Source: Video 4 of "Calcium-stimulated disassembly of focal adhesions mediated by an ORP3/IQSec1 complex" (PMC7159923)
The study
The authors work on how cultured human cancer cells control their focal adhesions, the integrin-based contacts that attach a cell to the matrix, during migration. They examine an Arf exchange factor (IQSec1), the GTPase Arf5 and the lipid transfer protein ORP3, using knockdown, live imaging and biochemistry.

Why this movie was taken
To follow ORP3 and focal adhesions together in a living cell. It shows one MDA-MB-231 human breast cancer cell expressing GFP-ORP3 (green, shows where ORP3 is) and DsRed-paxillin (red, marks focal adhesions). No drug or knockdown is mentioned for this movie. Live cells in this study were plated on fibronectin-coated glass and filmed at 37°C on a spinning disc confocal with a 60X objective. Single merged panel, one frame every 15 s for 30 min; the file appears to repeat frames, and no clock is visible in the two frames seen. Scale bar 10 µm.

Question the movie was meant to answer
Where is ORP3 in the cell relative to focal adhesions, and does this differ between parts of the cell or change over time as its edges move?

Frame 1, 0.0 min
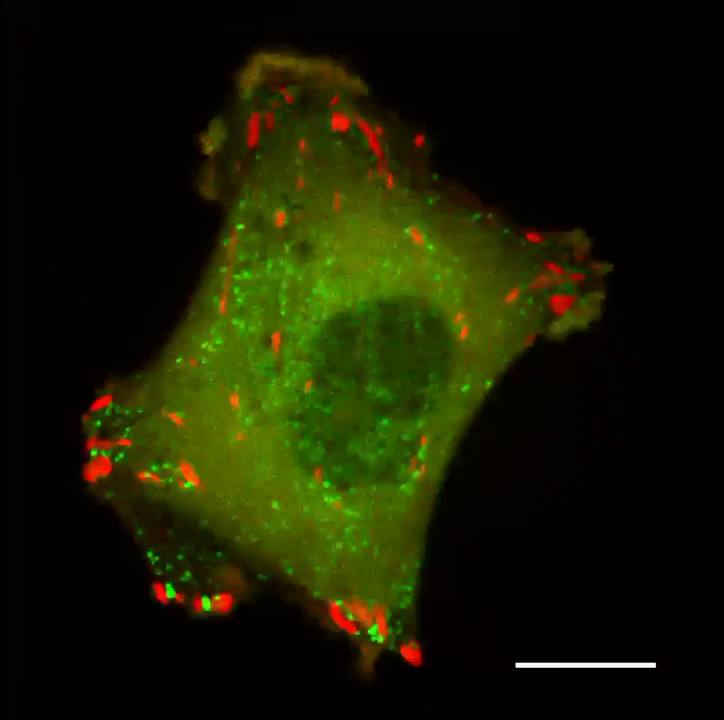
This MDA-MB-231 cell is anchored to its substrate by integrin adhesions, mostly clustered at its corners, where paxillin, a scaffold on the cytoplasmic side of integrins, marks dense plaques. A migrating cell must build adhesions at advancing edges and dismantle them where it withdraws. From other work, ORP3 can bridge the ER, through VAP proteins, and the plasma membrane, through phosphoinositides, and it can extract PI4P at these contacts (PMC8049286, PMC10917420). The movie tests whether ORP3 gathers near adhesions according to what the local edge is doing.

ORP3 is already unevenly distributed. Much of it appears cytosolic, as a diffuse haze largely excluded from the nucleus, while the rest forms puncta across the cell body and at some corners. The brightest puncta sit beside, and in gaps between, paxillin plaques at corners and a thin flap on one side of the cell, so ORP3 neighbours adhesions more than it coats them. At the opposite side, the adhesions lie under broad, thin, ruffle-like margins and have only sparse, dimmer puncta nearby. The puncta are probably ER–plasma membrane contacts, but neither membrane is labelled. One frame cannot show which edges are spreading or retracting, or whether ORP3 arrives before adhesions disassemble.

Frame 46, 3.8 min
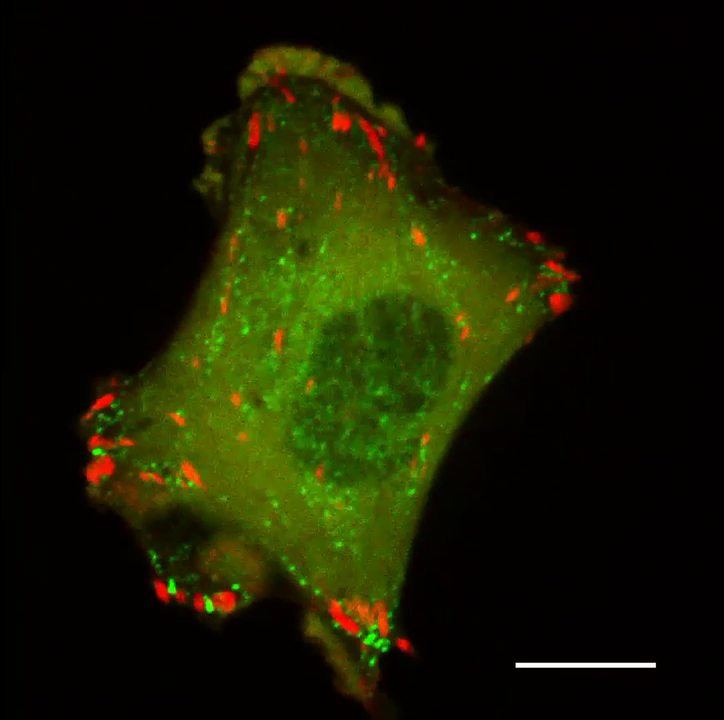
The cell is remodelling both ends at once: the leading crescent spreads sideways while its front barely moves, and at the corner opposite it ORP3 is accumulating most strongly. At that corner, the compact ORP3 clump between paxillin plaques grows by roughly half into a larger group of bright puncta by 2–3 min. The outermost adhesion then shrinks and shifts slightly inward, mostly after 2.5 min. This order fits ORP3 arriving before disassembly, but the neighbouring large plaques persist despite having ORP3 beside them, so proximity alone does not dissolve an adhesion within minutes. A thin sheet also extends from this corner, and from about 2.7 min small ORP3 puncta enter its base, so the corner is not simply retracting and ORP3 is not confined to its withdrawing side.

The crescent's own adhesions gain little ORP3. The ruffled corner near the nucleus withdraws its thin lobes by about 2 min; its plaques remain, and the few dim puncta beside them multiply over the same minutes, so recruitment here accompanies withdrawal. Local recruitment to membrane contacts probably underlies these gains, although punctum movement could contribute.

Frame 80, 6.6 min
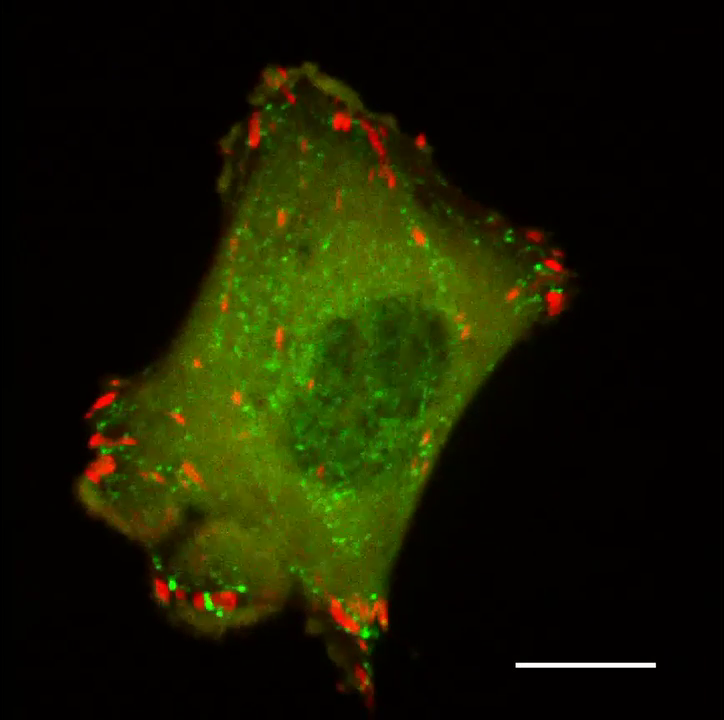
The corner opposite the leading crescent completes one adhesion turnover: its outermost paxillin plaque thins to a streak by about 5 min and is then gone. The ORP3 group beside it shrinks to a compact remnant over the same minutes, so the recruitment looks transient, as if the contacts probably dissolve once the local adhesion has come apart. New paxillin plaques appear farther out in the thin extension from about 4.5 min and strengthen, so this corner is exchanging adhesions. A file of small ORP3 puncta already lies along the extension and stays beside these growing plaques, so ORP3 can neighbour an adhesion while it is being built.

The leading crescent is now retreating, mostly after 5 min, while its adhesions persist with only a few puncta nearby. At the corner on the nuclear side, ORP3 puncta multiply between plaques as the tip draws back slightly, which fits recruitment to withdrawing edges. The side flap complicates that rule: rounded lobes of thicker cytoplasm sweep out over it and its lamella spreads past stable plaques that still have bright ORP3 in the gaps. ORP3 may therefore mark adhesions primed for turnover, with another signal setting the timing.

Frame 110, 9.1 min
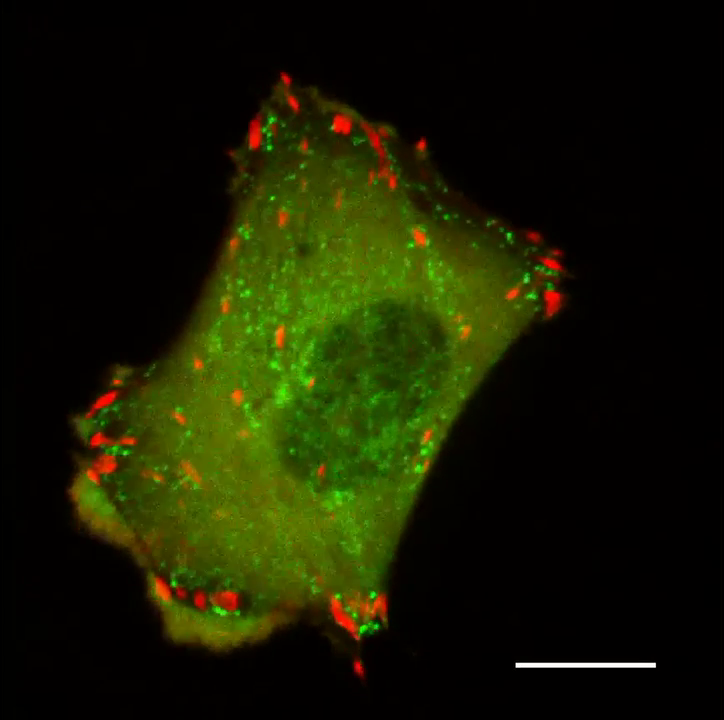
The former leading crescent keeps retreating, and it now recruits ORP3: from about 7 min, puncta gather beside the large paxillin plaque on one flank of its tip as the thin ruffles shrink back and leave the outermost adhesions at the very edge. This cell end had few puncta while spreading, so the switch supports local recruitment following withdrawal. The plaque itself is still intact, so any disassembly must lag by minutes.

The opposite corner withdraws its thin extension. One of its young plaques comes to adjoin the large base plaque, a small one is lost, and one remains at the tip. ORP3 puncta sat beside and partly over that tip plaque until about 8 min and are gone from it by 9.1 min, while ORP3 stays concentrated between the larger plaques at the base.

The side flap keeps spreading, and ORP3 among its plaques falls by more than half; what remains shifts from a gap to a patch along the outer side of the largest plaque. Farther in, a pair of adhesions that had ORP3 puncta beside them from the start loses about half its paxillin, although other interior adhesions keep theirs. Adhesion disassembly beside ORP3 is therefore not limited to retreating edges; here it occurs behind a spreading one.

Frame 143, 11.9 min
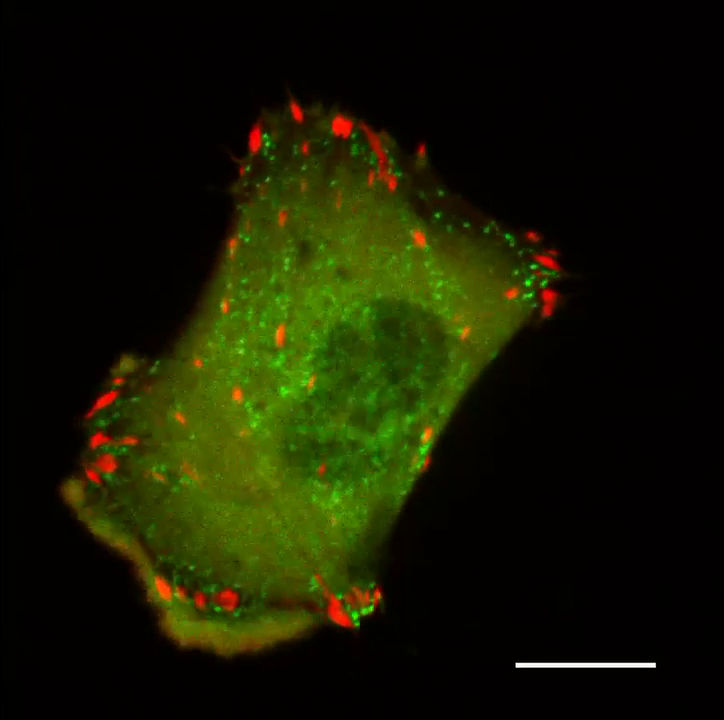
The corner opposite the former leading crescent completes its withdrawal. Its thin extension and last tip adhesion are gone by about 10.1 min, after that adhesion had already lost its own ORP3 puncta. ORP3 stays concentrated along the outer gap between the base plaques, and on the flank away from the flap those plaques thin and fragment by 11.9 min. Their long exposure to ORP3 fits recruitment before disassembly, yet the largest plaque beside the same puncta persists as a thick wedge, probably still bearing load.

The former leading crescent also loses its outermost adhesion, between about 10 and 11 min, with no puncta beside it. The ORP3 group beside its flank plaque thins while that plaque is still intact, so an ORP3 episode can subside without dissolving the adhesion. New puncta meanwhile line both sides of the long plaque on the other flank, which begins to thin slightly.

In the spreading flap, ORP3's patch along the largest plaque disperses by about 11 min as the lamella extends sideways and the edge plaques remain. The pair of inner adhesions fades to faint traces. ORP3 also dims between the plaques at the flap's outer end, so a spreading edge loses contacts. The nuclear-side corner, now nearly stationary, keeps its ORP3 between plaques. Sustained ORP3 thus favours withdrawing or stalled corners.

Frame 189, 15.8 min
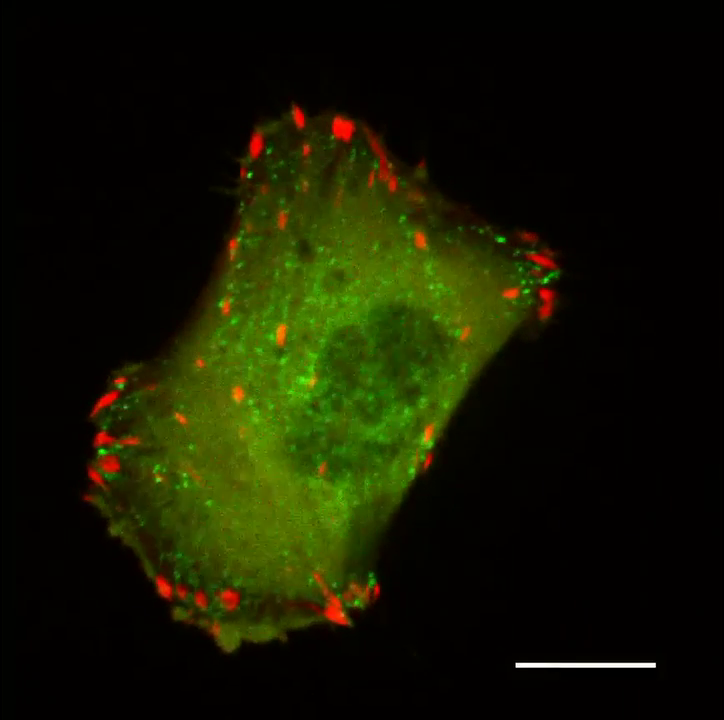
The side flap has switched from spreading to retraction. Its smooth lamella turns ragged after about 13 min and shrinks back toward its plaques, probably as actin-driven protrusion gives way to contraction. ORP3 responds locally: from about 13.8 min it brightens in the gap between plaques at the outer end of the flap, and puncta gather around small, faint adhesions farther in. The plaque row nearer the wedge corner gains little ORP3 even though its lamella is collapsing too, so edge withdrawal alone does not predict recruitment. Small paxillin spots, probably young adhesions, also appear in the thinning margin; a short chain of ORP3 puncta reaches toward them at about 14 min but does not last.

At the wedge corner, ORP3 clears from the outer side of the large plaque, which has slimmed modestly but remains, while its fragmented neighbours fade further. The former leading end has almost stopped retreating, and its ORP3 falls by about half from 13 min. Its long flank plaque thins while puncta still line it, so thinning overlaps the ORP3 episode rather than following it. The nuclear-side corner, also stalled, keeps most of its plaques but loses about a third of its ORP3. ORP3 therefore seems to subside once withdrawal stops, before any renewed spreading.

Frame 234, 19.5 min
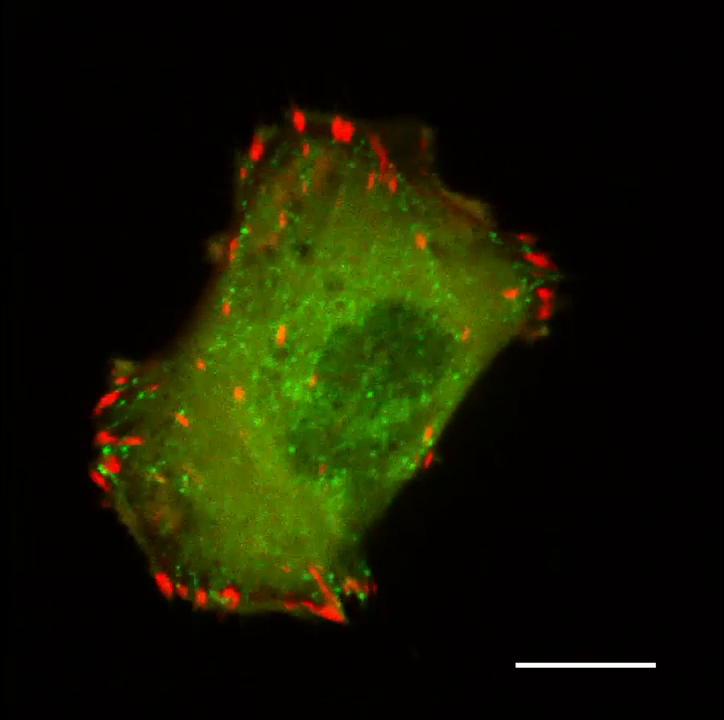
The cell reverses its polarity again: the side flap finishes collapsing while the former leading end resumes spreading. The flap's ragged lamella withdraws to its plaque row by 19.5 min, leaving a taut, inward-curved edge that is probably under actomyosin tension. The small paxillin spot in that margin is lost at about 19 min without clear ORP3 build-up. Meanwhile paxillin lengthens along the edge beside the wedge plaque, so retraction here reinforces some adhesions as others go. ORP3 becomes brightest yet between the plaques at the flap's outer end, yet those plaques persist.

From about 17 min, thin ruffles grow between the former leading end and the nuclear-side corner, but the edge itself moves outward only after about 18 min, widening into sheets by 19.5 min. ORP3 puncta become sparse among the adhesions at both sites, while most of the plaques remain. A focus shift could contribute, but the flap's puncta brighten over the same minutes, so the loss looks local. ORP3 at the former leading end was already down to about a quarter of its peak by 17 min, so contact loss precedes renewed protrusion here and more probably follows the end of withdrawal.

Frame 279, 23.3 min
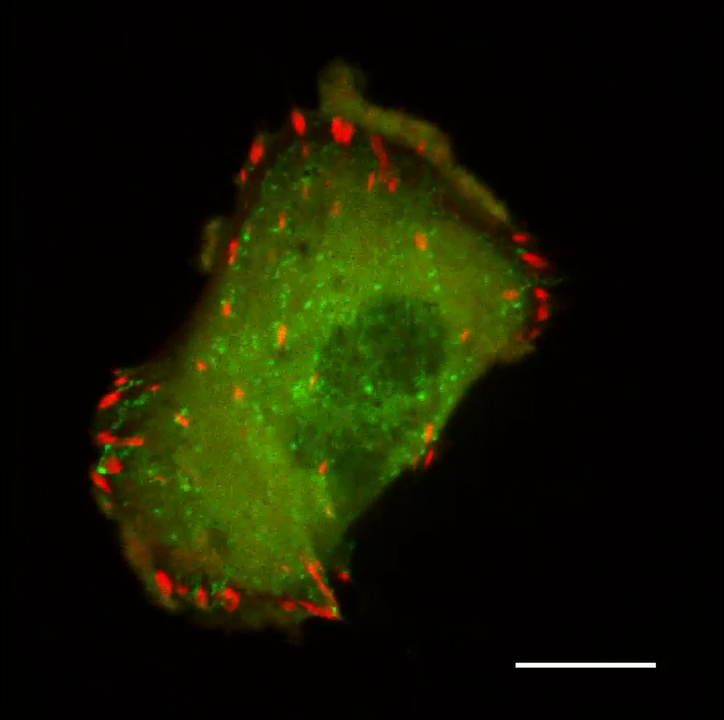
The wedge corner almost finishes dismantling the fragmented adhesions on its flank away from the flap. Their paxillin shrinks from about 20 min to one small spot by 23.3 min as the edge draws inward. Most of the ORP3 puncta around them have already gone by about 20.5–21 min. This is the clearest case here of long ORP3 exposure accompanying disassembly, with the contacts lost before the last paxillin. The large wedge plaque only slims, so it probably still bears load.

The flap is spreading again: its taut edge gives way to a new lamella from about 20.8 min, while ORP3 thins in the gap between its outer plaques, which persist. The ruffles at the former leading end fuse into a continuous band by about 22 min and push past the tip plaques, with few puncta nearby. Spreading edges here are thus poor in ORP3 contacts. At the nuclear-side corner, the lower large plaque divides into two.

One exception lies inward of the wedge corner, where ORP3 gathers along small adhesions at about 22–22.6 min, and one of them then gains paxillin. ORP3 proximity therefore does not by itself signal disassembly.

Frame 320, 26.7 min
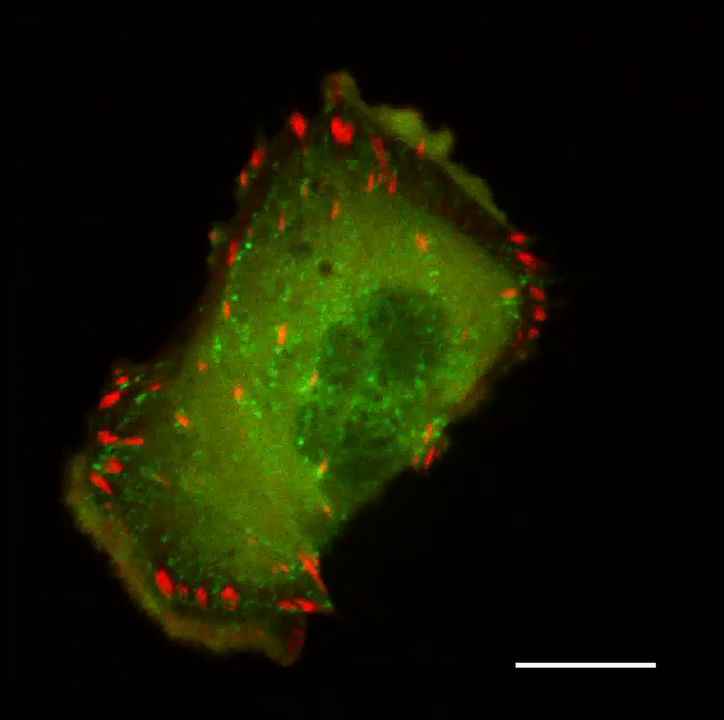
The side flap has become the cell's main advancing front. Its lamella grows steadily and, by about 25.6 min, forms a continuous band from the outer plaques round to the wedge corner, probably driven by actin assembly. The plaques behind it stay in place as anchors, though their paxillin dims modestly, while ORP3 in the gap between the outer ones dims and the puncta around a thin interior adhesion mostly clear by 26.7 min. This strengthens the link between protrusion and contact loss. Faint paxillin appears in the lamella beside the wedge corner without clear ORP3, possibly the first stage of new adhesions.

The wedge plaque, which had only slimmed, now partly disassembles: after a bright ORP3 punctum sits at its tip until about 25 min, the tip draws inward and one arm shortens. The last fragment on its far flank is also gone by 23.9 min. Opposite, the band beside the former leading end narrows and becomes ragged, so protrusion there is stalling, with no clear ORP3 gain yet. The nuclear-side corner holds its plaques, with a small cluster of puncta beside an inner one at about 24–26 min, while a narrow new sheet spreads along the concave margin next to the nucleus.

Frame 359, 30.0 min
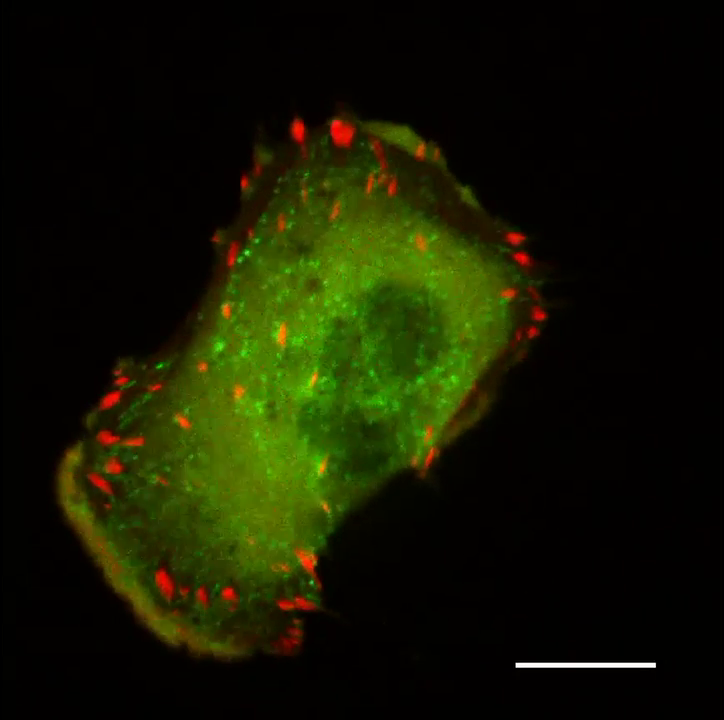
The cell keeps the side flap as its front while its opposite end contracts again. The small lobe at the tip of the former leading end withdraws, mostly after 28.3 min, as the ruffled band beside it narrows. ORP3 responds only slightly, far less than in this end's first retreat: puncta become more distinct from about 28.3 min in a line along the inner side of the neighbouring flank, next to an adhesion that persists. The edge adhesion that fades above it, which had ORP3 beside it at about 8–12 min, now has none close by, and the two large tip plaques remain. Withdrawal this time brings little recruitment, so the two are not tightly coupled.

At the nuclear-side corner, one plaque beside long-standing ORP3 thins to a streak and nearby puncta dim, another sequence of exposure, disassembly and contact loss. The wedge plaque also shortens further.

The faint paxillin beside the wedge corner condenses into short streaks without clear ORP3, probably maturing adhesions, although the lamella tip there pulls in. Overall, ORP3 neighbours adhesions and its contacts come and go with edge behaviour, but the movie alone cannot show that it causes disassembly.

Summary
This cell moves by exchanging integrin adhesions between edges that alternately protrude and withdraw. ORP3 has a diffuse cytosolic pool and puncta, probably ER–plasma membrane contacts, that gather beside and between paxillin plaques. At 0 min ORP3 was strongest at the wedge corner and side flap, and sparse beneath the former leading end and nuclear-side corner. The nuclear-side corner withdrew its lobes by about 2 min and gained puncta as it did so; the former leading end retreated from about 3 min, mostly after 5 min, and gained most of its puncta from about 7 min. At both, ORP3 peaked by about 12.6 min and fell once withdrawal had stalled, before ruffling resumed from 17 min. The flap spread early, and its ORP3 fell from about 6 min; it collapsed from about 13 to 19.5 min with ORP3 gain only at its outer end, then spread again from 20.8 min and lost those puncta. At the wedge corner, long ORP3 exposure accompanied loss of the flank adhesions by about 24 min. Many large plaques beside ORP3 nevertheless persisted, so proximity alone does not trigger disassembly.

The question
The movie answers this partly. Its clearest result is location: ORP3 puncta neighbour adhesions, mostly in gaps between plaques, with little overlap (0, 6.6 and 15.8 min). ORP3 also differs between edges and changes over time. The nuclear-side corner is sparse while ruffled (0 min), richest after withdrawal (11.9 min), and sparse again by 19.5 min. The flap's plaque row dims as it first spreads (6.6–11.9 min), and its outer end as it becomes the main front (23.3–30 min). Exceptions prevent a strict rule: the flap's plaque row gained little while collapsing, and the former leading end recruited little in its second retreat (26.7–30 min). Bright puncta also became about half as abundant over the movie while the diffuse pool stayed steady. One unperturbed cell, without membrane markers, cannot show that ORP3 drives disassembly.

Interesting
1. Broad new lamellae carry diffuse signal but almost no puncta (23.3 and 30 min). ER may lag behind protrusion, so contact loss could reflect ER exclusion rather than regulated ORP3 release. However, ORP3 had largely gone from the former leading end by 17 min, before its edge advanced, so exclusion cannot explain every loss. ORP3's placement at contacts is known to depend on calcium and PKC (PMC8049286), so brief local calcium entry during withdrawal is another candidate. I am confident of the pattern, not the cause. Imaging an ER marker, a plasma-membrane PI4P sensor and a calcium reporter with ORP3 would separate these.

2. Adhesions were lost both with and without ORP3 beside them. Young plaques in the wedge extension (lost by about 10.1 min) and an inner pair in the flap (faded from about 5 to 12 min) had puncta beforehand. The outermost adhesion of the former leading end (lost by about 11 min) and the flap-margin spot (lost at about 19 min) had no lasting build-up. Adhesions may have more than one disassembly route. My confidence is moderate, because dim puncta could be missed. Tracking adhesion lifetime against ORP3 exposure, with and without ORP3 knockdown, in many cells would test it.

3. ORP3 puncta form short rows between plaques at the flap's outer end (23.3 and 30 min). They may follow ER tubules along microtubules that target adhesions. In Caco-2 cells, the ORP3 partner VAPA anchors ER–plasma membrane contacts to adhesions and supports their microtubule-dependent disassembly (PMC10917420). My confidence is low. Microtubule and ER co-imaging, then low-dose nocodazole, would test this.

